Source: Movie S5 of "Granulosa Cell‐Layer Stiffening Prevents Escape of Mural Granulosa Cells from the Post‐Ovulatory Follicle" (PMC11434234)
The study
The authors grow mouse ovarian follicles in culture, trigger ovulation with the hormone hCG, and ask what determines whether mural granulosa cells (mGCs, the cells lining the follicle wall) stay inside an opened follicle. They test the role of focal adhesions, which attach cells to the extracellular matrix, by knocking down their structural proteins.

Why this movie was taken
It compares a control follicle (left, si-Control, scrambled shRNA) with one treated with lentivirus against talin 1 (right, si-TLN1). Virus was added 48 h before the ovulation-inducing medium; follicles were tested 6 h after hCG. By the stated protocol, an operator blinded to group pierces the follicle wall once with a microneedle, then presses on the surface with the non-needle tip. The view appears to be stereomicroscopy without a fluorescent marker. Scale bars 200 µm. No clock is visible in the frames supplied and the frame interval is not stated. The panels are partly or wholly black in the first and last frames, probably an editing transition.

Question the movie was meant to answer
Does TLN1 knockdown change what happens to the mGCs when the follicle is punctured and pressed, compared with control?

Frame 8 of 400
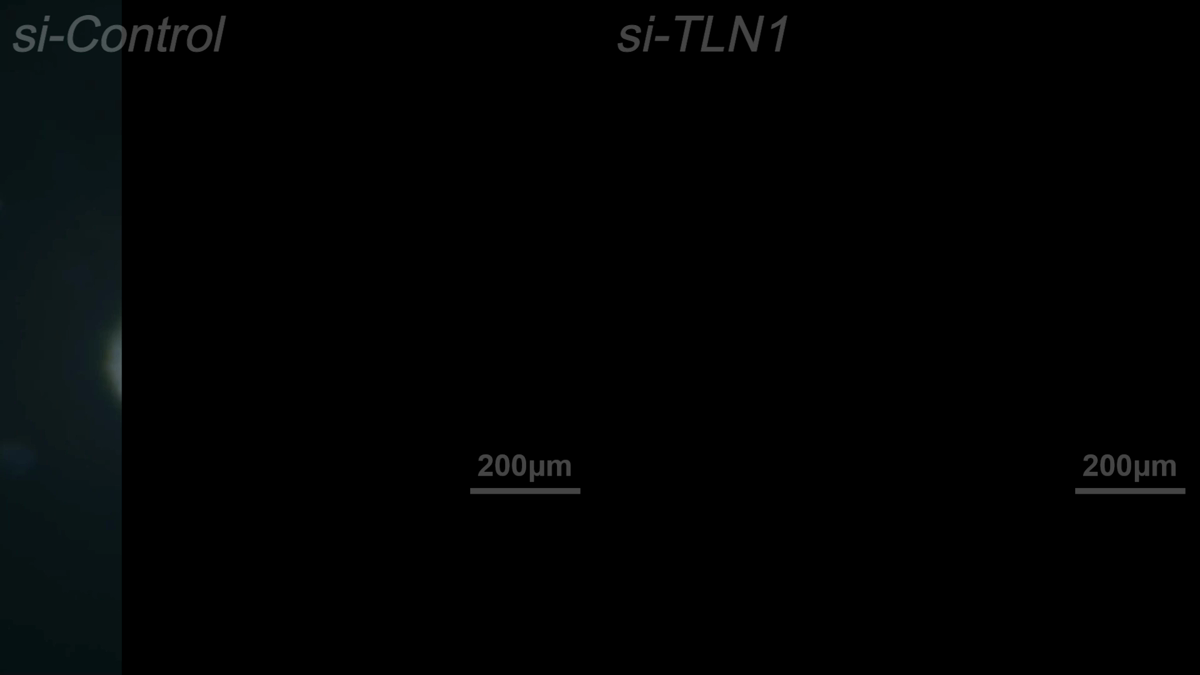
The system is a pair of cultured mouse ovarian follicles. In a preovulatory follicle, the oocyte sits in its cumulus cells beside a fluid-filled antrum, and several layers of mural granulosa cells (mGCs) line the wall inside a basal lamina, with theca outside. hCG acts on LH receptors, mainly on the mGCs, and starts the ovulatory programme. In mice the wall normally ruptures about 12 h later; the cumulus-oocyte complex leaves, while most mGCs stay and luteinize to build the corpus luteum. At 6 h these follicles should not yet have ruptured on their own, so the needle supplies the opening and the pressing supplies the expelling force.

The test is what holds the mGCs back. Integrins grip the extracellular matrix, and talin 1 both activates them and couples them to actin. If that link bears the load, talin-depleted mGCs should escape more readily through the hole; if cell-cell junctions or the matrix suffice, both follicles should behave alike. Knockdown is probably partial, and this frame cannot show its extent.

Neither follicle's state can be read yet: the si-TLN1 panel is black, and the exposed control strip shows only a bright curved edge, possibly the follicle margin, with no needle or released cells discernible.

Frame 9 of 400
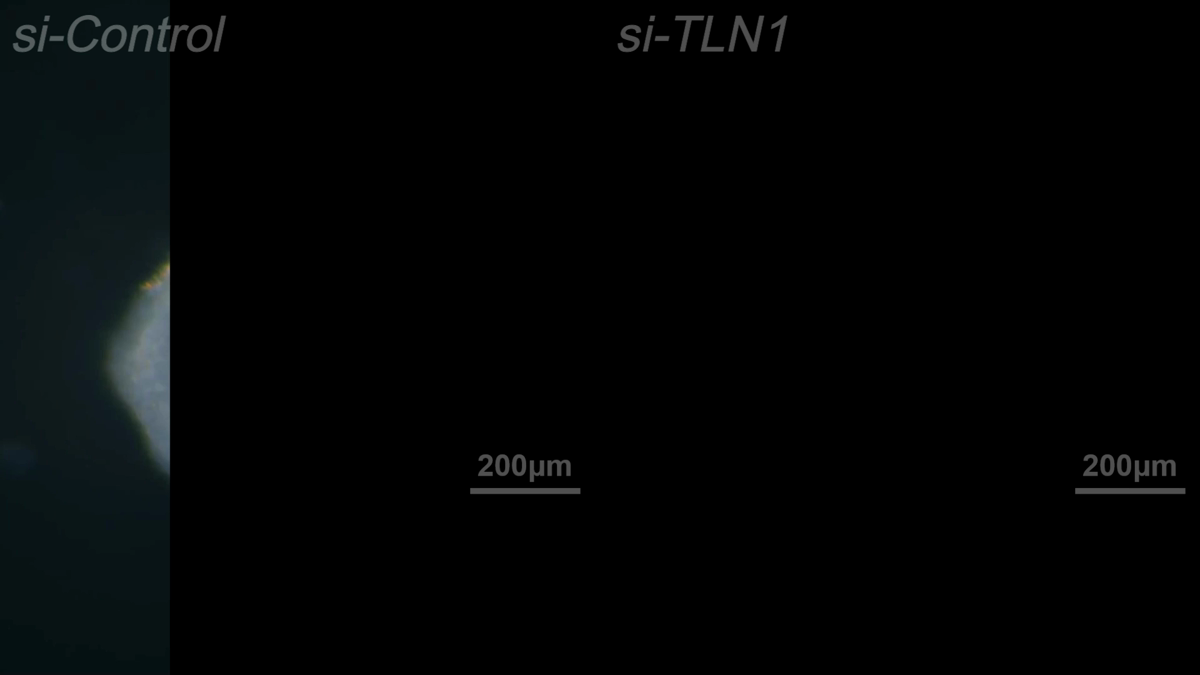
The control follicle shows no visible response yet. The wipe has simply uncovered more of it, and its outer edge sits where it did in the previous frame, so the wall has not bulged or been pushed. This supports the earlier guess that the bright edge was the follicle margin.

The exposed part is a pale, opaque body with a mostly continuous outline. Without a label, that brightness probably comes from light scattered by densely packed granulosa cells and the surrounding theca. The exposed chord already spans nearly 400 µm, which fits a large antral follicle, although the antrum and oocyte cannot be made out. Its blunt, angular profile need not mean damage, because a cultured follicle can be uneven.

No needle, opening or escaping cells appear along the visible wall. The si-TLN1 follicle is still hidden, so mGC retention cannot be compared.

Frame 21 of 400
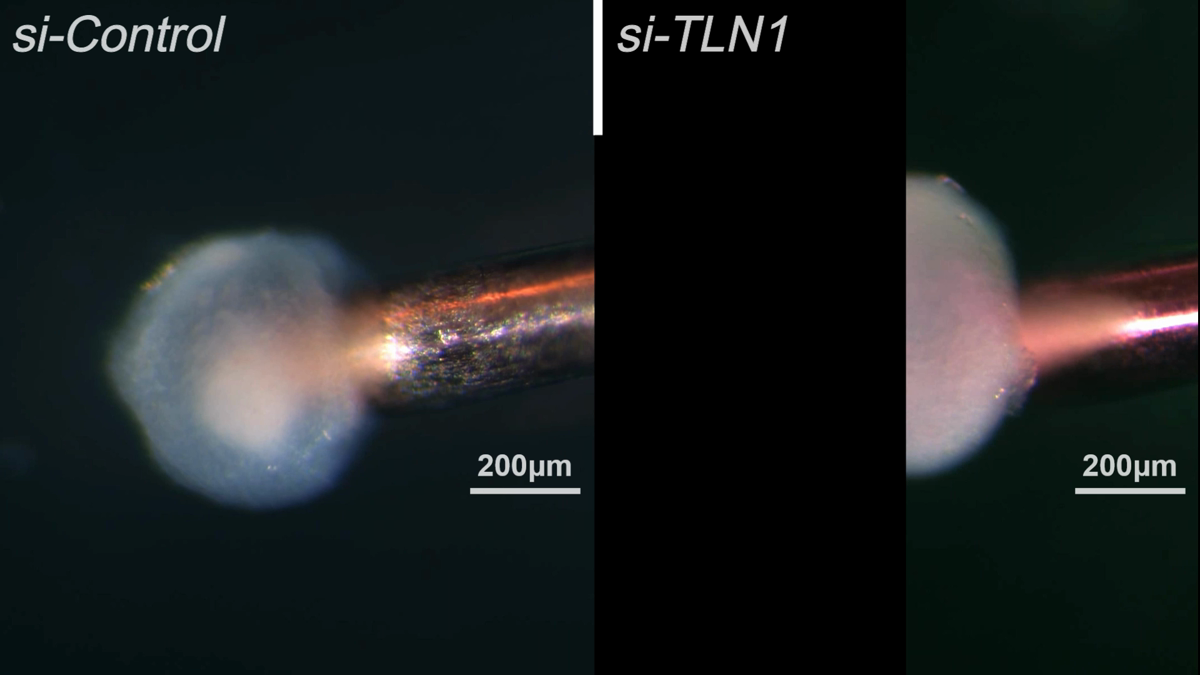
Both follicles are still holding their cells, with an instrument now visible at each wall. The control follicle keeps its shape while the needle stays still against or inside its side, so no pressing has begun and the mGC layer is not yet being tested. Its warm, hazy tip blurs into the tissue, which could mean the tip is already embedded or that it lies above or below the wall and scatters light; I can't confirm a puncture.

The control is about 500 µm across and rounded, with one blunt corner. It is more translucent than I described earlier, with a paler patch inside that could be the cumulus-oocyte complex, a thicker granulosa region or partly needle glow.

The si-TLN1 follicle, still half hidden, is about 550 µm tall with a smooth edge. The few specks near its needle are too sparse to count as escaping mGCs. So talin loss has not visibly made the intact follicle fall apart, though its retention remains untested.

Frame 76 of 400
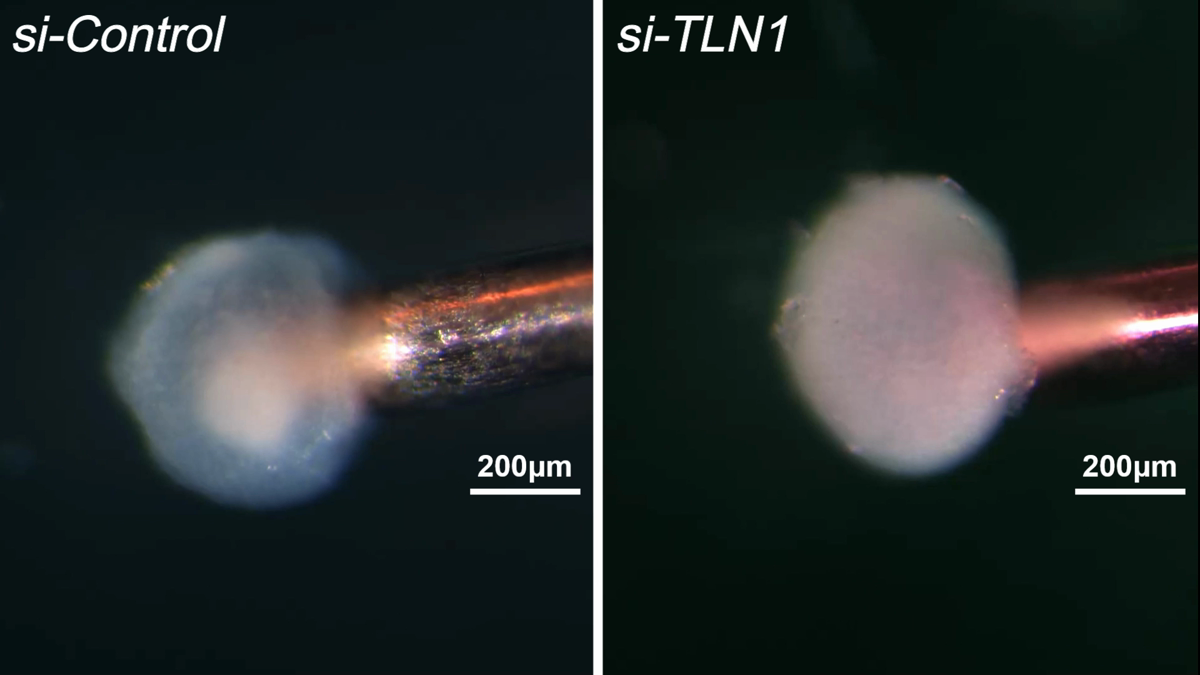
Neither follicle has responded yet: each keeps its outline, each needle stays where it was at the wall, and no cells leave. The authors' labels mark both bodies as follicles. The picture may be held still for labelling, so this stillness says little about how firmly the mGCs are attached.

The si-TLN1 follicle, now fully exposed, is a closed oval of about 430 by 550 µm, close in size to the control. Talin depletion, however complete, has therefore not visibly broken up the follicle before loading. The basal lamina, theca and cell-cell junctions could still hold it together, even if integrin anchorage is weak. The small tufts on its far side do not spread, so they are more likely clinging theca or stroma than escaping mGCs.

This follicle looks more evenly opaque than the control, perhaps from a thicker wall or a different orientation, but the lighting also differs, so I wouldn't credit the knockdown.

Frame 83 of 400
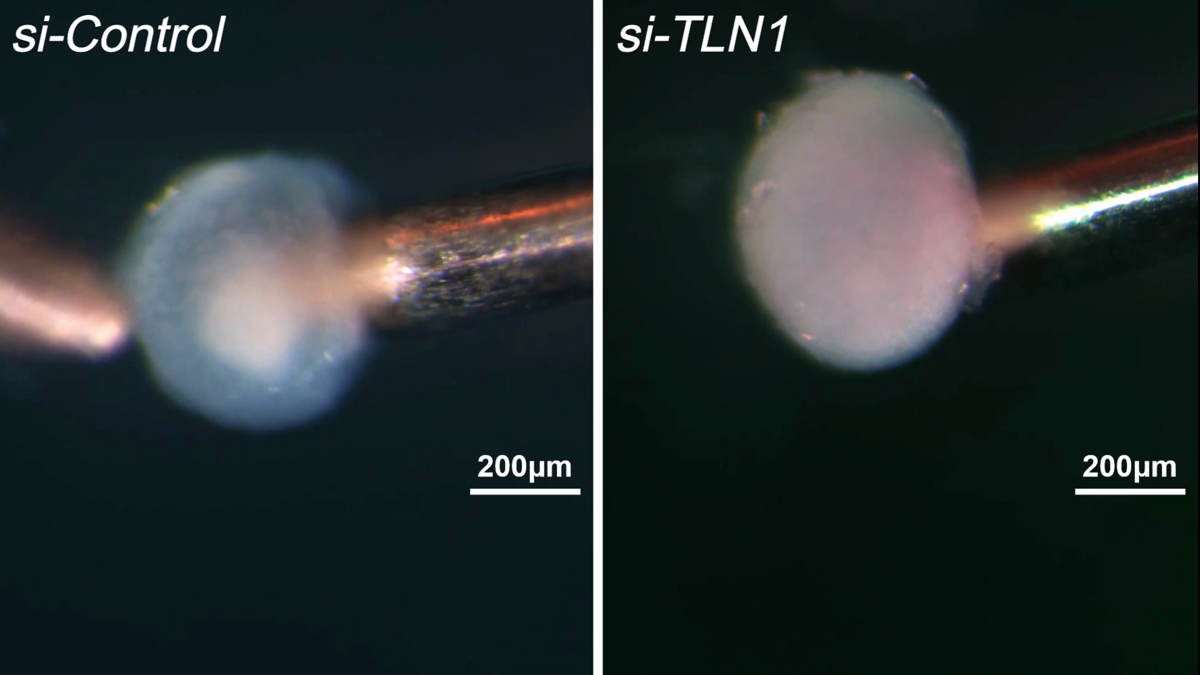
The control follicle is now being approached for loading: a second instrument has reached the wall opposite the first needle, and the blunt corner that stood there one frame earlier has flattened by roughly 25 µm. This is probably a local dent, though a slight roll of the follicle would look similar. The rest of the outline and the pale inner patch hold their shape, and no cells escape. The wall, with its basal lamina and theca, therefore absorbs this light contact, but mGC anchorage is barely tested without a clear opening or strong pressure.

The si-TLN1 follicle has no second instrument yet. It shifts together with its needle and stays a closed oval of the same size. That could mean the needle grips or pierces it, but a moving dish would do the same. Its tufts, including the one beside the needle, travel with it instead of dispersing, which supports attached tissue over loose mGCs.

The first tool may be holding the follicle, so I was too quick to treat it as the one that would press.

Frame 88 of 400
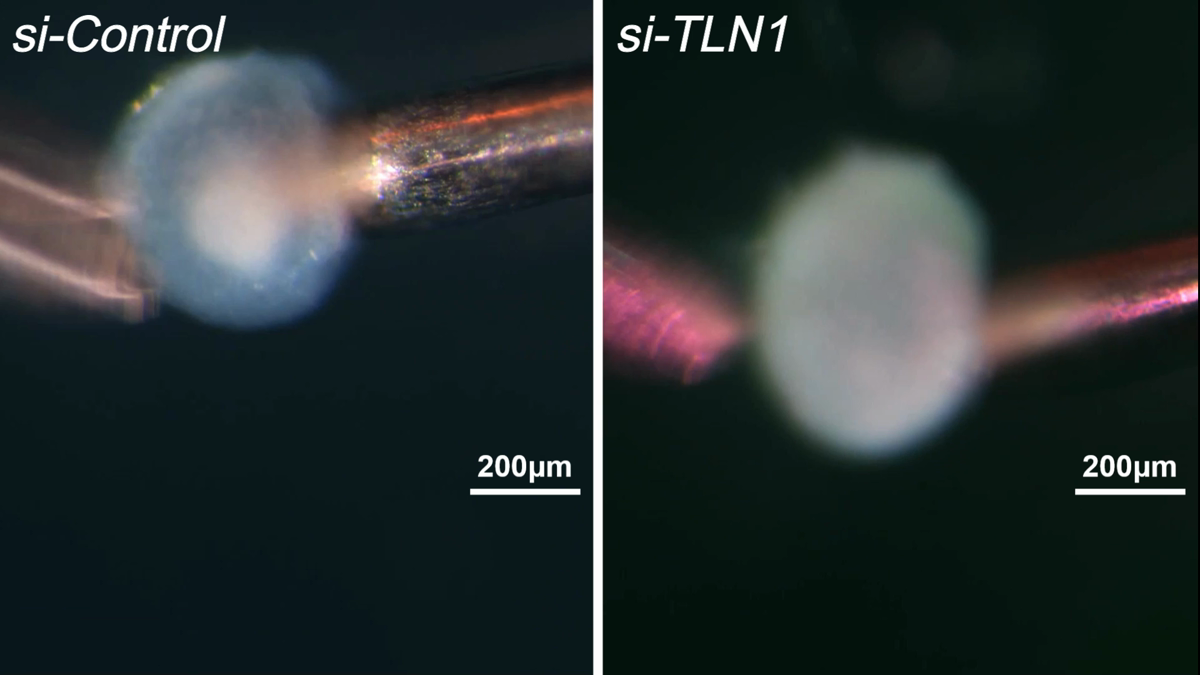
Both follicles are now being worked between two tools, and both still keep their mGCs inside. In the control, the second tool overlaps the lower side of the wall, perhaps probing or piercing it, although it may only lie above it. The control then moves about 180 µm with the first needle while its diameter and pale inner patch stay unchanged. That supports the first needle as the holder and suggests an intact layered wall carrying the load, though a moving dish would look similar.

The si-TLN1 follicle is now approached from the side opposite its holder. It remains a closed oval, and its slightly longer, narrower look is too small to call compression while it is out of focus. A faint haze appeared briefly beside the holder, where a tuft was already attached, so it isn't convincing evidence of escaping cells.

No opening is visible in either, so stable shape probably reflects the basal lamina, theca and cell junctions, and leaves talin-dependent anchorage untested.

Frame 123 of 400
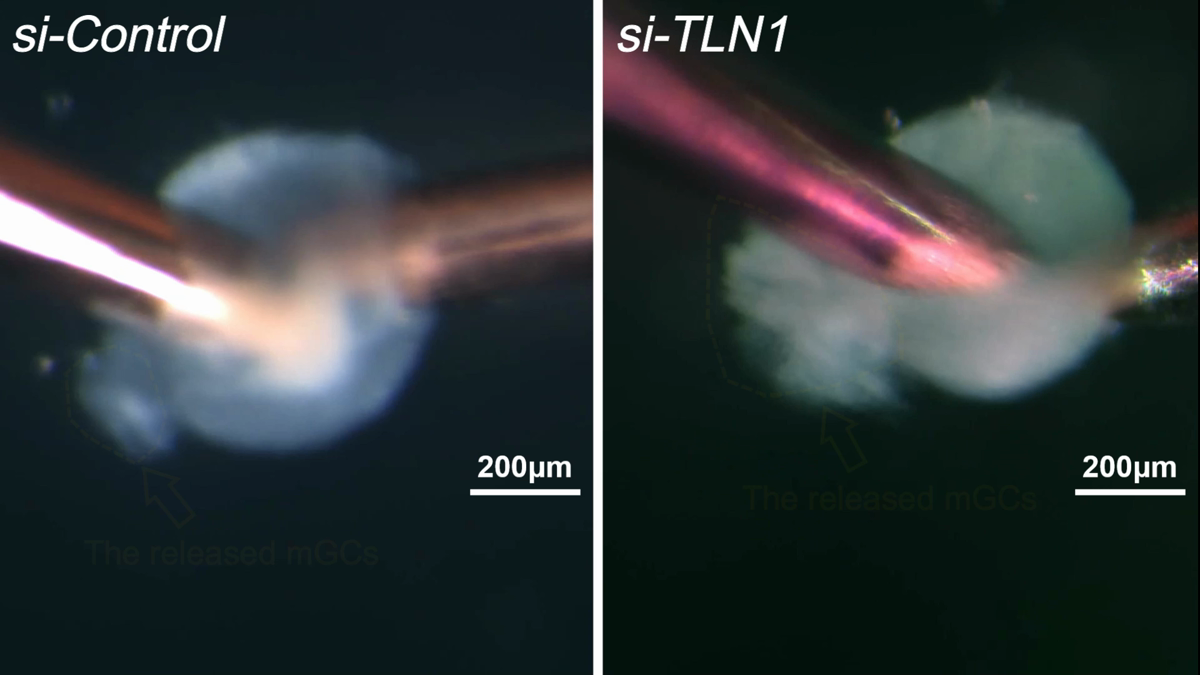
Granulosa cells leave both follicles only once pressing begins, and more leave after talin 1 knockdown. First a tool is driven against each wall: it indents the si-TLN1 follicle into a waist and overlies the control's lower flank. It then withdraws, and both follicles stand rounded and closed with no cells spilling. This was probably the piercing step, because a small dark mark now lies on the control's flank where the tool had been, and both follicles later give way on the flank the tool had worked. Puncture alone therefore released no visible mGCs from either.

Under the returning tool, the si-TLN1 follicle puts out a wisp within a frame or two of being pressed, soon swelling into a frayed mass about 320 µm across. The control bulges at the marked flank for some fifteen frames before a separate lobe, roughly 170 µm wide, appears. The authors' label identifies both as released mGCs.

This fits weaker integrin–actin coupling letting mGCs detach from the basal lamina under load, and the clumping suggests that cell-cell adhesion persists. Force, hole size and synchrony between panels are unknown, and the control, stretched to about 580 µm, is squeezed hard too.

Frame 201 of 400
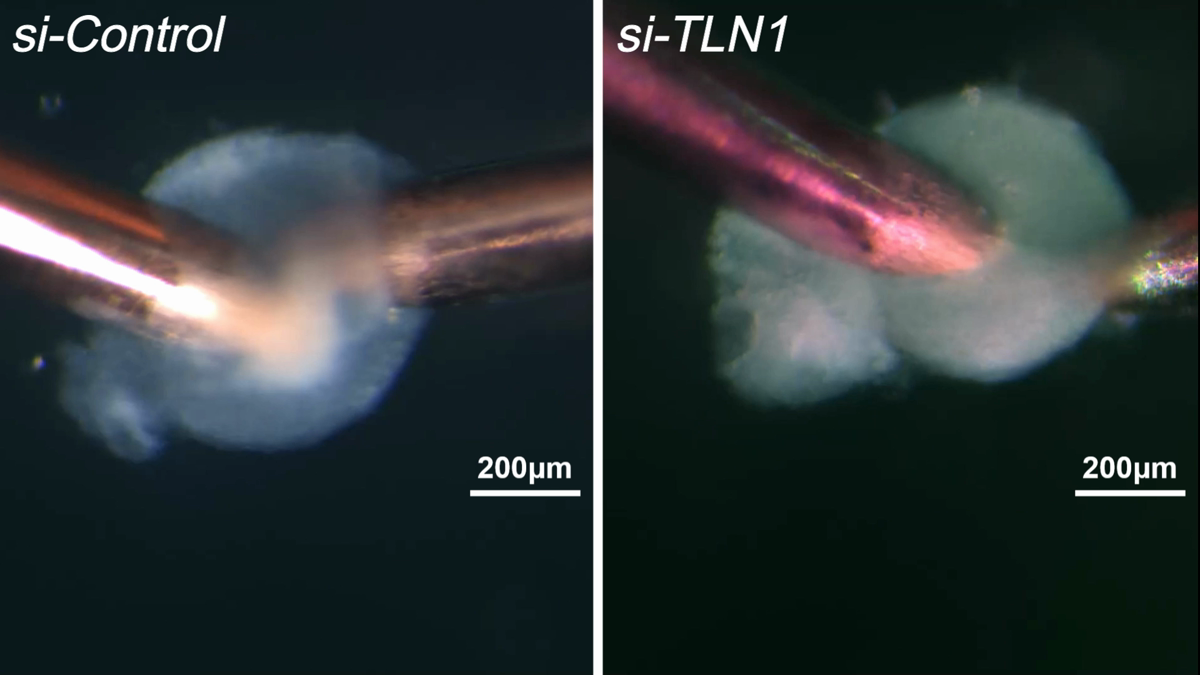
Talin-depleted mGCs escape a little further and then stop, leaving the clearest comparison so far. Early in the interval, the si-TLN1 mass changes from a frayed plume to a fuller sheet about 330 by 360 µm, with a notch at its free edge and a denser, perhaps folded, centre. The control lobe only shifts outward and spreads slightly. Within the authors' outlines, the released si-TLN1 mGCs cover roughly three times the control's projected area, although the tools hide part of each mass.

The cells emerge as a coherent body, which supports my earlier reading that cell-cell adhesion survives while anchorage to the basal lamina gives way. Weaker talin linkage would let many attached neighbours leave together. Both follicles remain rounded, so neither wall has collapsed and many cells probably stay inside.

After this early change nothing moves, tools included, probably because the picture is held for labelling; that stillness doesn't show that release has ended.

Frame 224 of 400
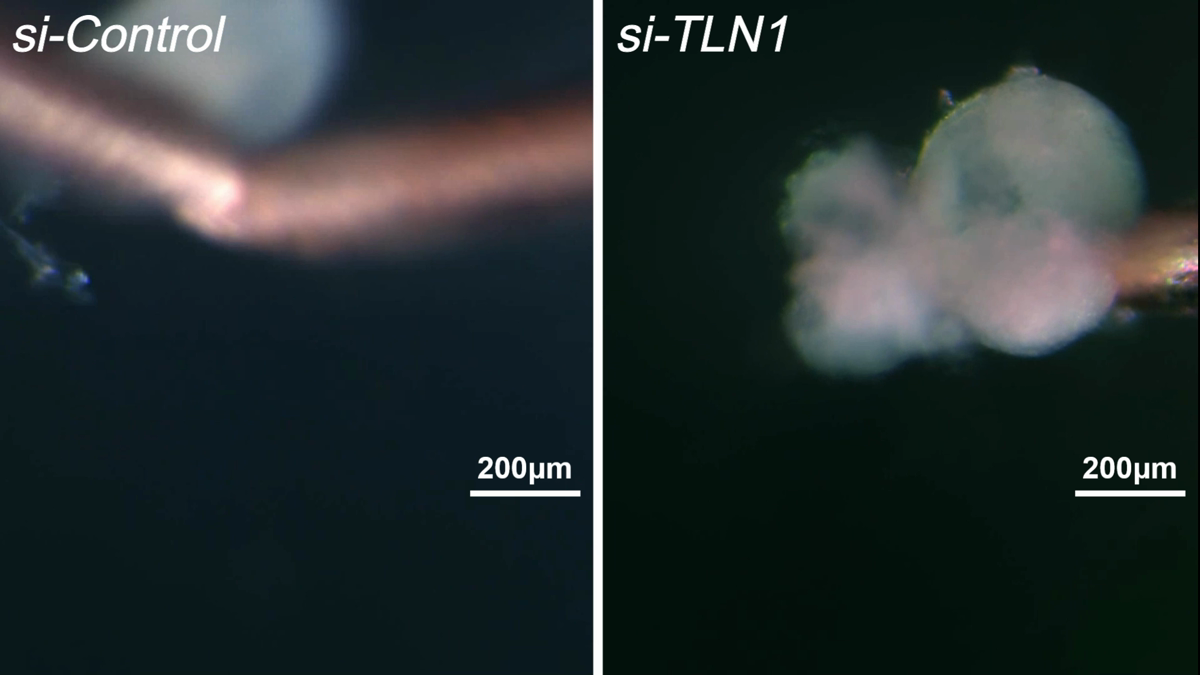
The talin-depleted mGCs stay outside once the pressing tool lifts, so their release outlasts the force instead of springing back. The uncovered mass is larger than it looked, about 430 µm tall in two lobes, one of which the tool had partly hidden. Its lobes hold together and do not disperse, again suggesting that cell-cell junctions survive the failure of anchorage. The si-TLN1 follicle keeps a rounded wall but now shows a waist and a darker, translucent patch, perhaps where the mGC layer has thinned or the tool left a dent.

The control passes the same check when its tool briefly lifts: its lobe also stays out but is still only about 150 by 250 µm, and its pale patch remains inside. The tool then returns, and the follicle slides almost out of view behind the two tools. The few strands left behind could be shed cells or debris, so this last move shouldn't count as further release.

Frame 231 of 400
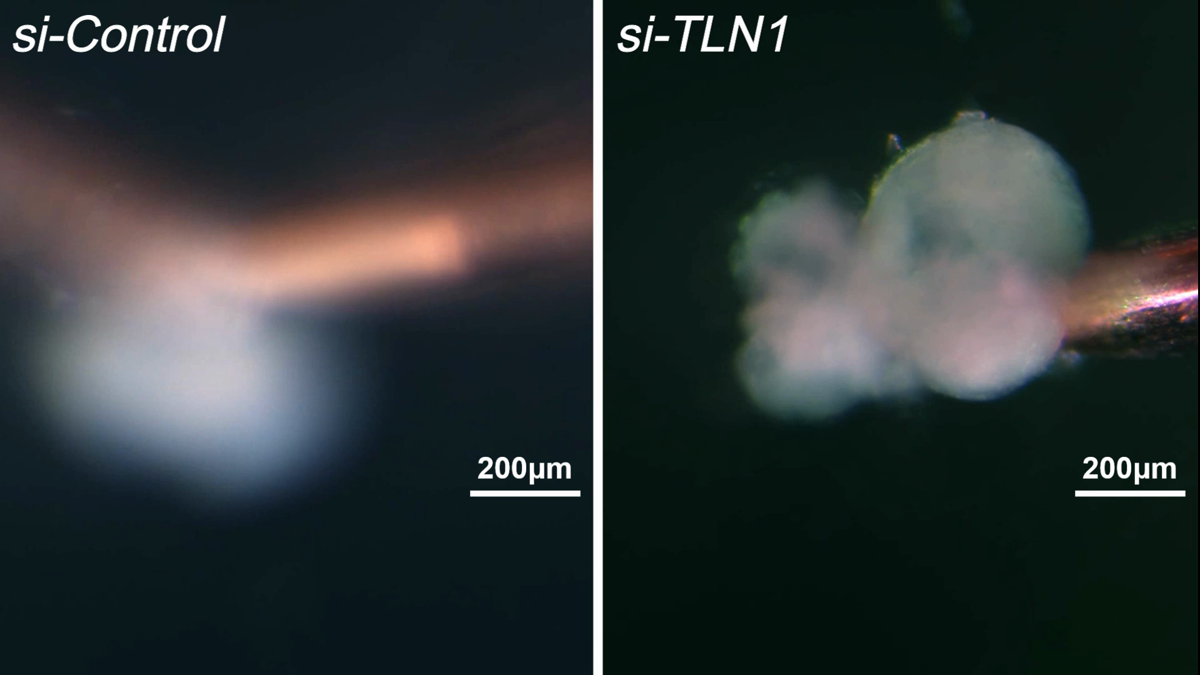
The talin-depleted mGCs stay outside as two lobes attached to their follicle, with no return and no visible shedding. Follicle, both lobes and holder shift together by about 125 µm in a single step and keep the lobes' roughly 430 µm height. Because the holder shifts by the same amount and nothing deforms, the field or dish may simply have moved. This carriage puts little load on the cells, so it cannot show how strongly they hold to one another. The more useful point is that the lobes keep their shape with no tool on them, which fits surviving cell-cell junctions, perhaps helped by extracellular matrix.

The control follicle is being worked again between its two tools. A pale body, probably the same follicle although another rounded body briefly appears nearby, is overlain by one tool and then tilts or flattens beneath them. A small lobe shows between the tools and is lost again, so it could be the earlier release, a squeezed bulge or the follicle turning. Because the body is badly out of focus, its changing outline cannot show new release. The strands stay behind near their old place, so they are probably debris on the dish.

